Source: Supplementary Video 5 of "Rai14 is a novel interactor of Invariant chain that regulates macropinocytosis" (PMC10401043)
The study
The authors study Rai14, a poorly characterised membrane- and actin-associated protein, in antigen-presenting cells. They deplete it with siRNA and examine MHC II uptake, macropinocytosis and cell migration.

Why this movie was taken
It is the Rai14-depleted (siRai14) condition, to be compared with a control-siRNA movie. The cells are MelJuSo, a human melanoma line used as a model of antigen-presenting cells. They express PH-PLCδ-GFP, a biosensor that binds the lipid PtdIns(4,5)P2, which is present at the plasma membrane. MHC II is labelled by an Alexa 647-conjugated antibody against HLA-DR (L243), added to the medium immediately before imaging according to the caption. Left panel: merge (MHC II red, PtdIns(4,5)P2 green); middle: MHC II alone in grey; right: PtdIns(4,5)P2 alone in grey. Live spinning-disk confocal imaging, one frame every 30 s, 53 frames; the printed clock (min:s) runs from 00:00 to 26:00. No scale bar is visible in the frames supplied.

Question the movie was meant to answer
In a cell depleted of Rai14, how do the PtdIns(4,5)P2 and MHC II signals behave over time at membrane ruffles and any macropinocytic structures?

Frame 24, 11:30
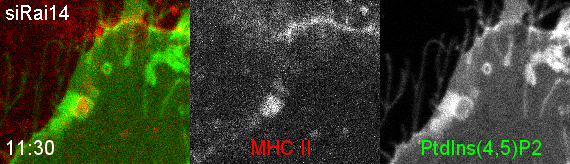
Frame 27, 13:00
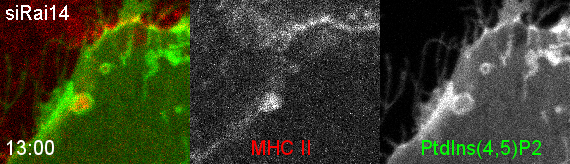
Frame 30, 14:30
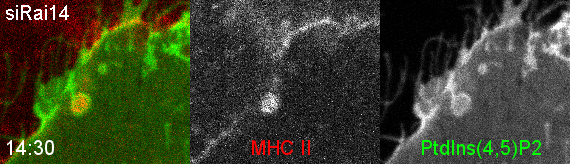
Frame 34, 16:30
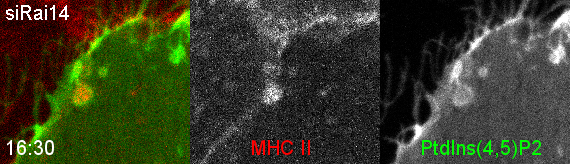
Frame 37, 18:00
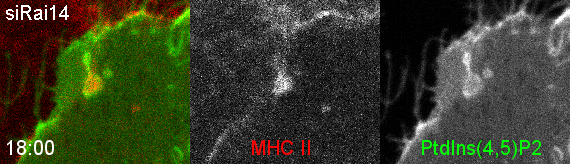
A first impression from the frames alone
A GFP-excluding pocket with MHC II signal but no obvious PtdIns(4,5)P2-enriched rim. Seen: between about 12:30 and 16:30 a pocket excludes cytosolic GFP and, around 15:30 to 16:00, carries L243 signal in an arc or ring beneath the margin. Its border lacks the sensor enrichment seen on the small ring and the MHC II-rich compartment. Known: an ordinary surface indentation should have plasma-membrane PtdIns(4,5)P2, whereas a macropinosome that has lost it would look MHC II-positive and sensor-poor. Inference: this may be the one structure in the cell that passed the lipid switch, which would mean depletion does not block it everywhere. An open indentation with little membrane in plane is the main alternative.

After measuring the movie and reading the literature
Dark pocket is probably a shallow edge hollow
In one Rai14-depleted cell, a dark spot near the edge looked like a vesicle that had lost a membrane lipid, but its MHC II signal was already there before it appeared, the cell edge beside it was weak, and it faded out at the edge, so a surface hollow is more likely, though not proven.

The tests that would settle this, z-sections, fluid dextran, a membrane dye and an endosome marker, do not exist for this cell. Everything below is one pocket in one Rai14-depleted cell.

The dark pocket is real. GFP falls to about a third of the cytosol in frames 25-26, the pocket looks round in frames 32-34, and it is gone by frame 37. An unguided search finds it in 8 of 10 frames, 25-34. It is roughly 1 micrometre across, judged from the paper's scale bar.

The reader saw no sensor rim, and that is right for most of the wall: no sector from 60 to 270 degrees rises above its surroundings, while the same profiling shows a clear rim on the small ring in 3 of 3 frames. On the right side sensor is high in 7-8 of 9 usable frames, but its excess is small and the bright streak extends past the pocket, so it may be another fold.

The MHC II signal is the weak point of the macropinosome reading. At the same spot it was equally bright in 10 of 10 frames before the pocket appeared, and it belongs to a broader band. During the pocket it exceeds both flanks in only 4 of 12 frames.

Two features favour a surface hollow. Through frame 31, the edge beside the pocket is weak in all 5 measurable frames, 0.76-0.99 times cytosol, against 1.38-2.27 in control corridors. And the pocket approaches the margin and is lost there, with hand-set and automatic positions alike, although unevenly. Against this, in frames 32-36 the barrier overlaps the control corridors, so an opening is not shown then. A closed vacuole, or a vesicle without sensor, remains possible.

I first used a dark void in the one control cell as support. On checking, that void seems to travel along the cell contact before stopping near one place in 13 of 14 frames. It shows that a rimless dark spot without its own MHC II ring also occurs in a control cell, but it resembles a vacuole more than a hollow. I lowered the hollow to about 60%.

The paper does not mention the pocket; Figure 4B follows the MHC II-rich compartment. Figure 4C finds retention in only about 30% of depleted cells, and loss of PtdIns(4,5)P2 at closure is known (PMC4179697). Bleb-base invaginations (PMC13213987) resemble it only in place and brevity. The observation is mostly right; the inference that this structure passed the lipid switch is not supported.

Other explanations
A. Closed macropinosome that has lost PtdIns(4,5)P2: 12%. For: rounded f32-34; no sensor peak over most of the wall. Against: MHC II is not specific to it; weak margin f25-31; no sensor-positive ring at that site was seen to lose signal (0 of 1 events); it fades at the margin.
B. Another GFP-excluding body (vacuole or fluid under the margin) with MHC II merely overlapping: 20%. For: the control cell has a dark void with GFP 11-28 against 52-58 and no MHC II ring, which the census places at x 33 (f8), 35, 43, 54, 73, then 81 (f15), as a moving body would be, and then near x 72-82 in 13 of 14 frames f14-27 (linking by position, identity not proven). Against: does not predict the weak margin in f25-31.
C. GFP-negative, MHC II-positive neighbour pushing in: 8%. For: red material around the cell (Fig. 4B overview). Against: MHC II does not rise when the pocket appears.
D. Noise, bleaching, splice or display artefact: under 1%. Cytosolic GFP stays 69-77 over f18-39 and the pocket is measurable in 12 successive frames, f25-36.

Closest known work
PMC10401043 (source, opened in passages): same cell, sensor and antibody; loss of PtdIns(4,5)P2 in control and retention at siRai14 cups; the pocket is not discussed.
PMC4179697 (review, opened in passages): PtdIns(4,5)P2 decreases upon macropinosome closure, the switch the reader invoked.
PMC13213987 (opened in passages): transient membrane invaginations at the base of expanding blebs. Same: transient, at a protrusion base. Different: those form with expansion, fade on retraction and are PLCdelta-PH-positive; ours is a dark pocket at a retracting protrusion.
PMC11542918 (abstract opening only): giant vacuole by a macropinocytosis-like process; larger.
What is left as new: nothing established, only an unmarked dark pocket in one cell.

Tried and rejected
MHC II ring around the pocket: within noise. Complete sensor rim: absent in most sectors; right-side excess small. Open mouth in every frame: supported f25-31, not f32-36. Using the control void as proof that the pocket is an ordinary hollow: withdrawn, since that void appears to move. 'MHC II enriched in pocket over flanks': 4 of 12 frames. Dark-spot census as a rate per condition: rejected, many hits are gaps between folds or spots at the image edge and there is one cell per condition.

